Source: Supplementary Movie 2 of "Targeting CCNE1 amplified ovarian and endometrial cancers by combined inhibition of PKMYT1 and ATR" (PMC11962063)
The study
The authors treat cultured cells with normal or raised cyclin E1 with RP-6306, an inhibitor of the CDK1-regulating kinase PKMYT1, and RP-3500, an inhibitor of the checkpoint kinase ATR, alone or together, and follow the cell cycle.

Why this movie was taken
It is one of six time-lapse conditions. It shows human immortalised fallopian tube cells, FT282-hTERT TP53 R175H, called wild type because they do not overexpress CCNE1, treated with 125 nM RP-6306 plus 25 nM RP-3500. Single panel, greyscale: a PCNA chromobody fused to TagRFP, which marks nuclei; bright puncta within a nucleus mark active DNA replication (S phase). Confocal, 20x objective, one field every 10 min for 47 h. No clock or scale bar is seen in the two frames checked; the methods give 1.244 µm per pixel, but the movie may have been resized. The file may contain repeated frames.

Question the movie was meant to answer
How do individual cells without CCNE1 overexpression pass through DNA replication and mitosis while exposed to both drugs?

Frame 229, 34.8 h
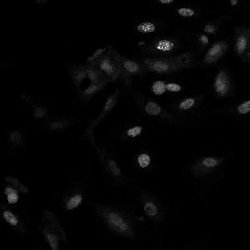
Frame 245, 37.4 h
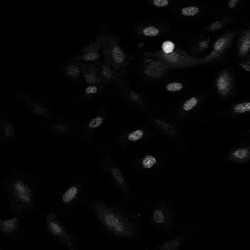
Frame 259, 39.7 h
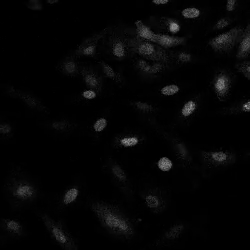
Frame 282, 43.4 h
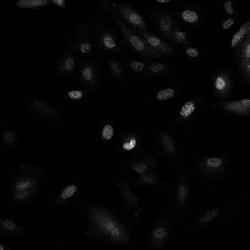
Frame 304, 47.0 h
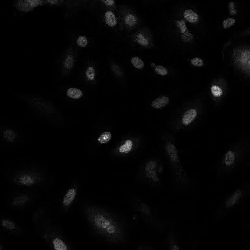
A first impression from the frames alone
Touching nuclei, then a thin PCNA-positive strand, then a small satellite body: a possible chromatin bridge that breaks. Seen: a curved, lobed shape at about 39.7 h becomes two separate nuclei by 43.4 h. A thin strand projects from one toward the other near 44-45.5 h, and at 47.0 h a small body sits at the facing side of the second nucleus. Inference: this order fits a persistent interphase chromatin bridge, which breaks and leaves a fragment. The region received daughters of the central cell that condensed almost directly after its foci vanished (33.2-33.5 h), so bridge formation from unfinished replication is an attractive but unproven link.

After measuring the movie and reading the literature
Nuclear strand parts, leaving a small satellite body
In one pair of nuclei under both drugs, a thin strand runs from one nucleus toward the other, comes loose, and ends as a small body beside the second nucleus; this fits a chromatin bridge that breaks, but it is one event without a DNA label.

What could not be tested comes first. There is no DNA or envelope label, one focal plane and one event, so the cause and the mechanism of breakage are untested. The full sequence was seen in 1 pair of nuclei in Movie 2 and in 0 of 5 other movies, and the scans of those movies were crude.

The shapes the first reader described are real, though the clock was wrong. Removing repeats leaves 283 frames, exactly 47 h, so the event spans about 39-42 h and the film runs five hours longer.

A faint lobed shape resolves into two nuclei. From about 39.5 h a thin tail leaves the facing edge of the left nucleus, above the mirror side in aligned averages. At 41.0-41.2 h it parts from the left nucleus, and within about half an hour the piece lies at the right nucleus. It rounds into a body holding about 6-9% of a nucleus's signal, stays there some two and a half to three hours, then drifts clear and dims.

Pointing at the partner and then moving onto it favour a tether between nuclei, so I give a chromatin bridge about 60%. Against this, no continuous thread was resolved, and both nuclei brightened during the event, so focus was changing. An untreated control nucleus also makes a protrusion and a tethered satellite, and the detector gave no excess in the treated movie. Nothing here shows a drug effect.

By eye, the likely mother had replication foci until 30.0 h, was compact at 30.5 h and divided at 31.8 h. A dimmer neighbour divided beside it, and the daughters were faint for some time, so I hold this lineage at 75%. It fits the reader's suggested ancestry but does not show that unfinished replication made the bridge.

The source paper plots envelope breakdown in S phase, in roughly a quarter of drug-treated wild-type cells (Fig. 5C), and micronuclei near 2% in wild type (Supplementary Fig. 6F). No bridge is mentioned in the passages searched. The nearest paper opened, PMC7347108, already describes interphase bridges lasting about 10 h and breaking mechanically; PMC13354794 already links RP-6306 to bridges and micronuclei. What remains is one possible example in these cells, with a satellite in the same interphase, which that earlier work did not find to be an immediate result of breakage. Histone and BAF labels across many divisions would test it.

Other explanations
1. A bleb or tail of the left nucleus that pinches off (22%). For: continuity unresolved; similar protrusion and satellite in the untreated control. Against: it points at the partner and the piece moves onto it.
2. Cytoplasmic process, midbody remnant, or a strand moving through focus and only seeming to part (14%). For: thin processes occur in spreading cells; nuclei brighten through the event. Against: continuous with nuclear signal, becomes a compact round body, and the left path is empty once focus is best.
3. The older micronucleus drifting past (2%). It was last detected at frame 226 at (140,42); the new body is seen to arise from the tail.
4. Compression or repeated frames (2%). Exact repeats were removed; the structure lasts 40 or more unique frames.
Within the bridge reading: (a) the nuclei may not be sisters, or may come from the dimmer mother (25%); (b) the cause may be PKMYT1 inhibition in mitosis (premature anaphase, PMC13354794) or spontaneous error in TP53-mutant cells. One event cannot separate these.

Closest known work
Nearest: PMC7347108 (opened). Bridges persist in interphase, median lifetime about 10 h, and break by actomyosin force. Same: parting in interphase about 9 h after division. Different: induced bridges marked with BAF, about 150 µm long before breakage; it reports that micronucleation is not an immediate consequence of breakage in that interphase.
PMC13354794 (opened): RP-6306 raises chromatin bridges and micronuclei in RPE1, linked to premature anaphase. Same drug and product; fixed cells for the bridge counts, no ATR inhibitor, no breakage followed in the passages read.
PMC9046089 (opened): RP-6306 raises micronuclei in CCNE1-high FT282; no bridge finding in the passages returned.
Not opened, abstracts only: PMC9911744 and PMC5520020, under-replicated DNA carried into mitosis; PMC8160109, review linking bridge severing to micronuclei.
Left as new: only the single live example in FT282 WT cells under both drugs, and a satellite in the same interphase if it is bridge material.

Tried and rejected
Peak finding in a local window jumped onto nuclei in several frames; replaced by segmentation and axis-aligned averages. Segmentation before frame 289 merged haze (57-101 px), so those sums are not used. Profiles along the axis have gap minima of 3.5-6 before parting and 1-2 after; blur alone could give this, so it is not counted as proof of a thread. Automatic back-tracking failed before frame 274. The first satellite detector timed out. The faster one found this event as the longest track in Movie 2, a positive control, but the CCNE1-OE hits inspected were mostly glow. The brightness-normalised one gave as many or more interior tracks in untreated Movie 1 (45, against 23 in Movie 2), many of them glow, so it gives no evidence of a drug effect and the counts are not used as rates.

